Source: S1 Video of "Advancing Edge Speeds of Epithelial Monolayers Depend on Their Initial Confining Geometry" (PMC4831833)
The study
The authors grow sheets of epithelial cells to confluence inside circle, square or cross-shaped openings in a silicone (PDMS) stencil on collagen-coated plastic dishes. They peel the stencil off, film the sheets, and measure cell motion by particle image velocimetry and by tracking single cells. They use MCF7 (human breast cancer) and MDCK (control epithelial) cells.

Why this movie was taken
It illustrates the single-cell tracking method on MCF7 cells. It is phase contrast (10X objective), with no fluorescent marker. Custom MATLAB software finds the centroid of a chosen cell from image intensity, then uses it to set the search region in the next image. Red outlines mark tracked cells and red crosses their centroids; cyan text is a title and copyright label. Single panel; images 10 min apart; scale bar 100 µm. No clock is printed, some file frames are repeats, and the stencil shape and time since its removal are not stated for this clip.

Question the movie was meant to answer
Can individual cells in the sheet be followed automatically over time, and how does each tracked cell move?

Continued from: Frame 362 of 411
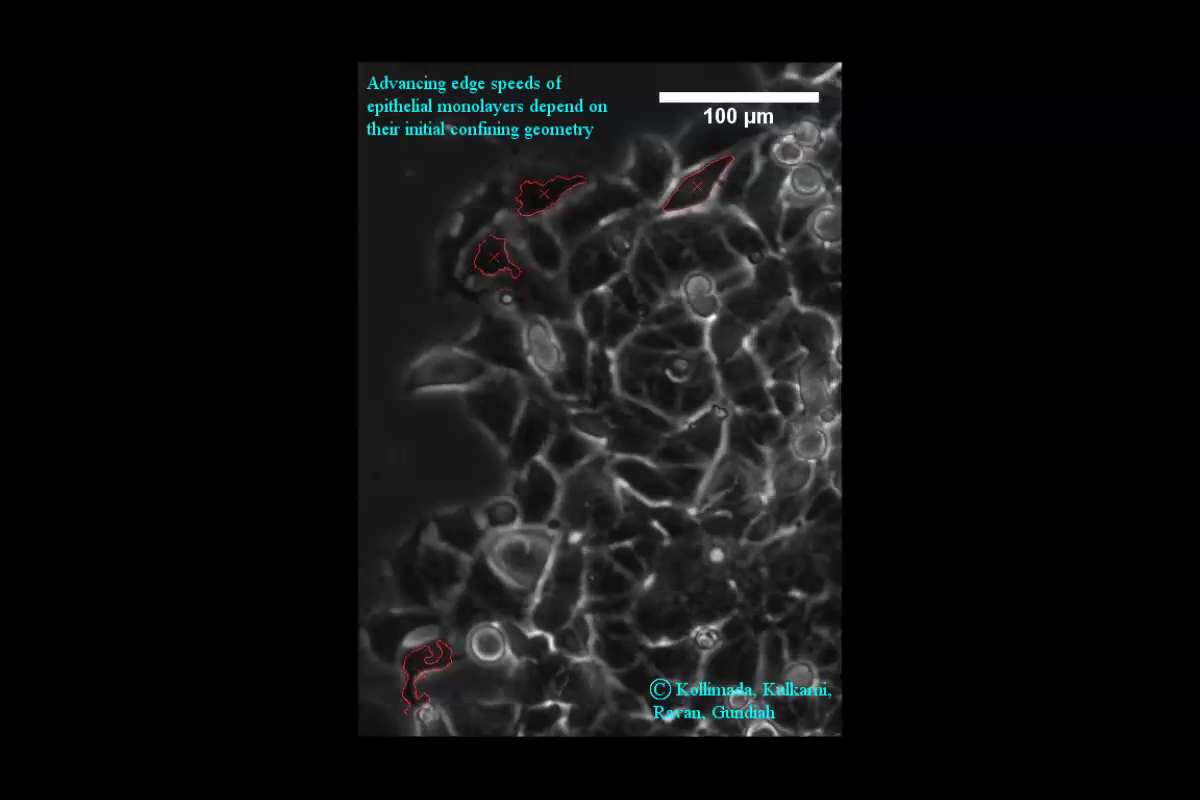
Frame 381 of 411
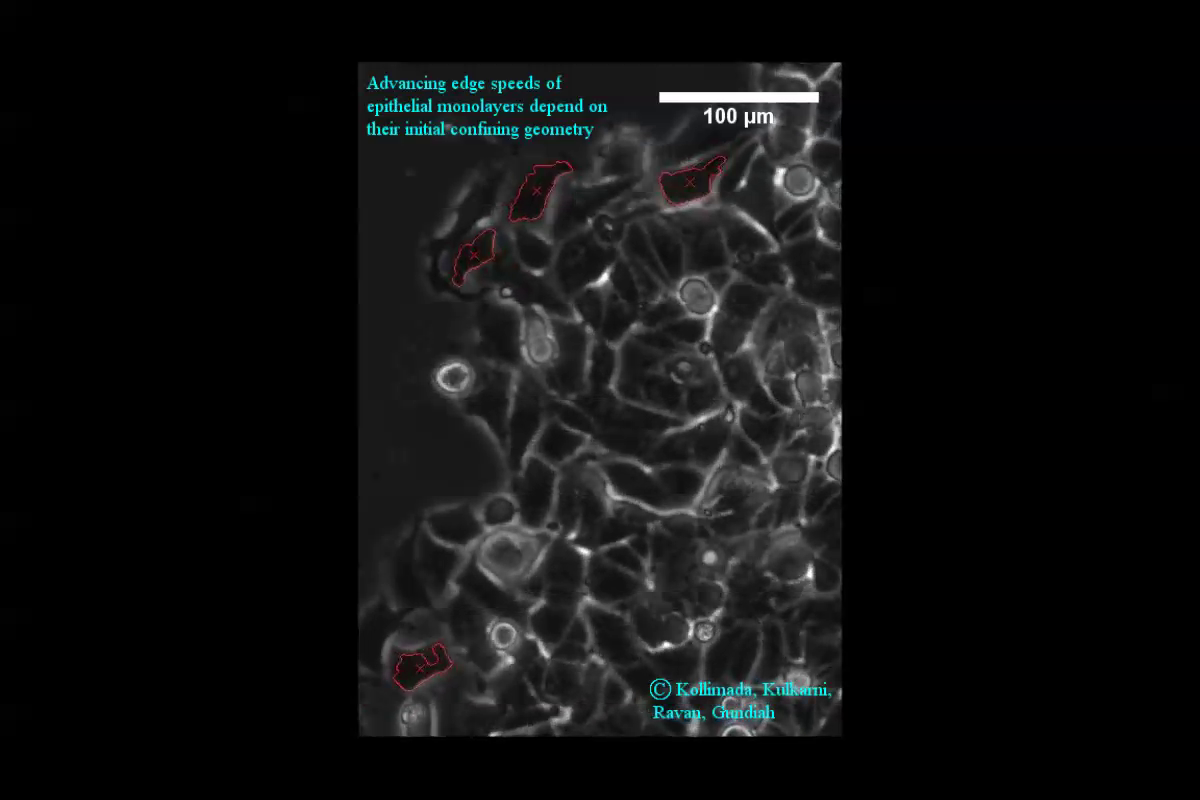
The front cell that had been respreading onto open collagen abruptly lets go again, pulling in its elongated tip between neighbouring frames late in the interval to become a very bright sphere about 23 µm across. It stays beside the sheet's margin without splitting; mitotic rounding or a second loss of adhesion both fit, and the mitotic trigger I discounted is open again.

In the lower lobe, the sphere divides late in the interval, about 1.6 h after it rounded. It gives way to a bright body about 17 µm across and a paler one touching it, and the paler daughter flattens almost at once while the bright one is displaced inward. The pair above the ringed cell loses its furrow stepwise, becoming one round body about 20 µm across. Its daughters may overlap in depth or cytokinesis may have failed, so my division reading is less secure. At the bay's inner end, a round body again stands out against a longer one, which favours overlapping daughters there. Near the upper margin, the two small bodies merge visually, dim and flatten, while the sphere beside them stays round.

The bay-side centroid moves steadily outward by about 13 µm, with its leading lamella gaining about 10, so this is largely migration. The top and upper-middle centroids shift only 5 µm. The bottom outline recovers from its hook, so its apparent shift is reacquisition.

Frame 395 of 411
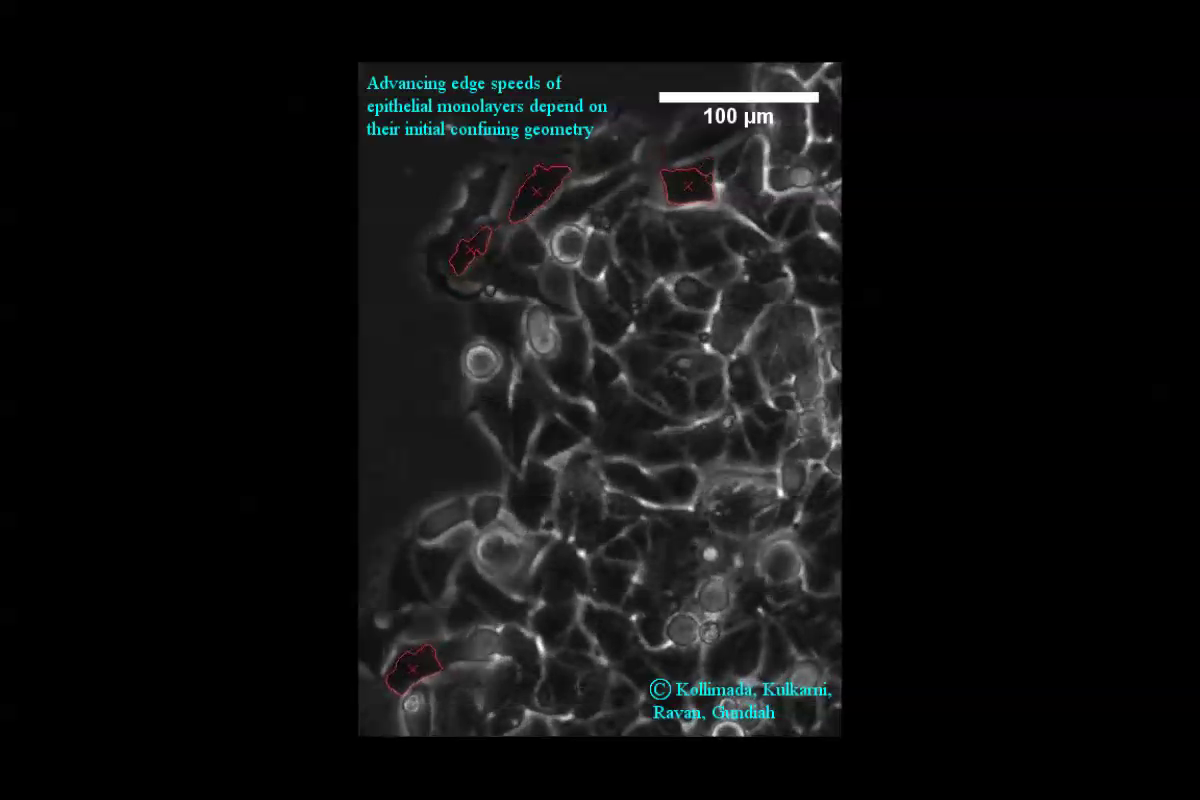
Contractile rounding and respreading are again occurring side by side in an intact sheet. The front cell that let go stays spherical but is drawn about 20 µm toward the sheet, quickly at first and then slowly. A remaining adhesion or tether probably reels it in, which argues against full detachment; it has not split.

Near the upper margin, the sphere I left whole divides early into two touching bodies, which soon dim. The sphere above the ringed cell flattens into a dark oval without a second furrow; its earlier split may have regressed, or one daughter may lie underneath.

Behind the upper-middle cell, a flat cell abruptly rounds to about 24 µm, probably entering mitosis. In the lower interior, two cells round up almost together late; daughters or coincident rounding both fit. The lower-lobe daughter that had stayed round now dims and respreads.

The tracked cells nearly stall: the bottom centroid moves about 4 µm outward and the others 1–3, within outline error.

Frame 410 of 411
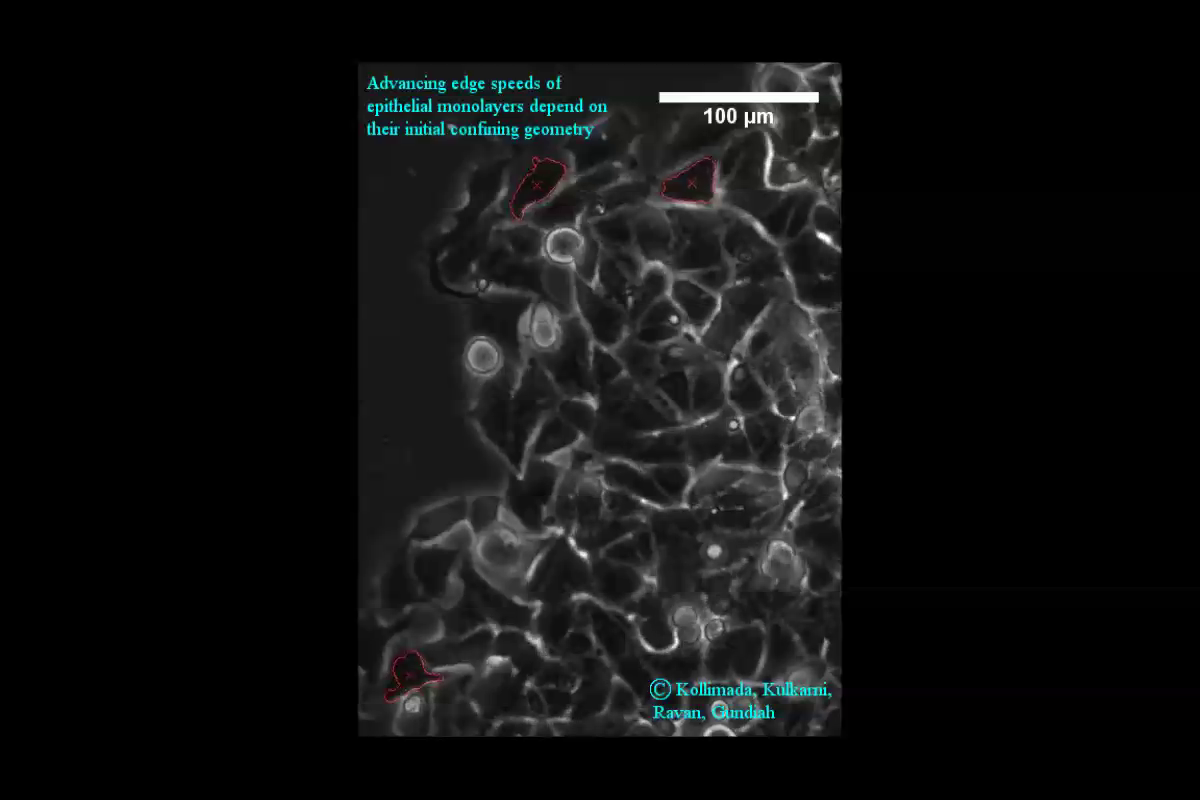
Rounded cells in the intact sheet take different paths, and some are dividing. In the lower interior, the two cells that rounded up almost together each split at about the same time, less than an hour after both were fully round. They give way to two pairs of small, touching bodies, four in all, which then start to dim. This shows two coincident mitoses, not one daughter pair. The sphere behind the upper-middle cell and the front cell that let go both stay round and unsplit, and the latter now drifts only about 3 µm, so its retraction is largely over.

The flattened cell above the ringed cell settles into a dark polygon about 30 µm across, completing its respreading. A small refractile body beside it is carried about 20 µm toward the margin, so neighbours are still rearranging. At the bay's inner end, a paler body now lies beside the bright oval, supporting my reading of two overlapping daughters.

The bay-side outline vanishes early although the lobe stays in place, so its track ends by segmentation loss. The other centroids shift about 4 µm, mostly as outlines change shape: automatic tracking works here, but not through every change in contrast.

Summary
MCF7 cells advance as a connected sheet. Front cells spread onto collagen while neighbours remain joined, probably through E-cadherin. Adhesion, contractility and crowding are inferred, because nothing is labelled. About 172 different images fill the 411 frames, so at 10 min per image the movie covers about 28 h, and one file frame stands for about 4 min.

From frames 1 to 162, the margin advanced unevenly, and domed cells behind the bay flattened as space opened (74–107). The lips of the bay drew together, nearly closing it by frame 227 and meeting by about 258. Below the bay, a smooth pocket opened inside the lower lobe (about 220–260), probably bare collagen left between fast front cells and slower cells behind. The front cell bridging this pocket lost its lower hold, so the pocket became an open notch (304–323). That cell respread by frame 335, rounded again by 381 and was drawn back toward the sheet by 395.

Division continued during the advance. Cells beside the bay (about 76–123), at the front (120–162) and in the lower lobe (297–350) rounded, split and flattened back into the sheet. Well-timed spheres stayed round for roughly 1–2 h before splitting. Other rounded cells respread without a visible split, so rounding alone does not identify mitosis. At frame 410, the sheet is still connected, with a ragged front.

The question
The movie answers this partly. Automatic tracking works while a cell keeps a distinct dark body. Between frames 1 and 410, the upper-middle centroid moved about 105 µm net and the bottom one about 110 µm, both mainly outward. That is roughly 4 µm per hour on average, with uneven speed. The bay-side centroid moved about 103 µm by frame 335. The top one moved only about 25 µm by frame 162.

Failures limit the details. The top outline is missing for much of 184–268, so its identity afterward is uncertain. The bay-side outline jumped to a false crescent (246), spilled repeatedly and vanished before 410. The bottom outline became a hook (362). Four margin cells cannot describe the whole sheet.

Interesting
1. The bridging cell released abruptly, respread for about 4 h, then rounded and retracted without dividing by the end (304–410). Contractility may have exceeded adhesion, or mitosis may have triggered the later rounding. In other cells, partial loss of adhesion alone can trigger actomyosin-dependent rounding that resembles mitotic rounding (PMC10165398). I am confident of the retraction, but not its cause. Traction force microscopy with labelled paxillin and histone, plus mild myosin inhibition, could separate these.

2. A sharp ring persisted inside a larger cell from about frame 136 to 374, some 16 h, then broke up and faded by about 395. It emerged from a granular, domed cell that overlapped its neighbours. It could be a cell-in-cell structure or a vacuole. In other work, 1.5–2% of adherent MCF7 cells contain engulfed cells, often with a crescent-shaped host nucleus and slow degradation (PMC5624876). I am confident that the ring persists, but not of its identity. Confocal imaging with membrane, nuclear and lysosomal markers would show whether it contains a nucleus.

3. Some apparent daughter pairs later looked like one body, especially the pair above the ringed cell (362–381), which flattened by 395. This could mean failed cytokinesis or daughters stacked in depth. The pair at the bay's inner end lost and regained its internal boundary, which favours stacking there. My confidence in failure is low. Three-dimensional imaging of histone and membrane would reveal whether one cell ends with two nuclei.

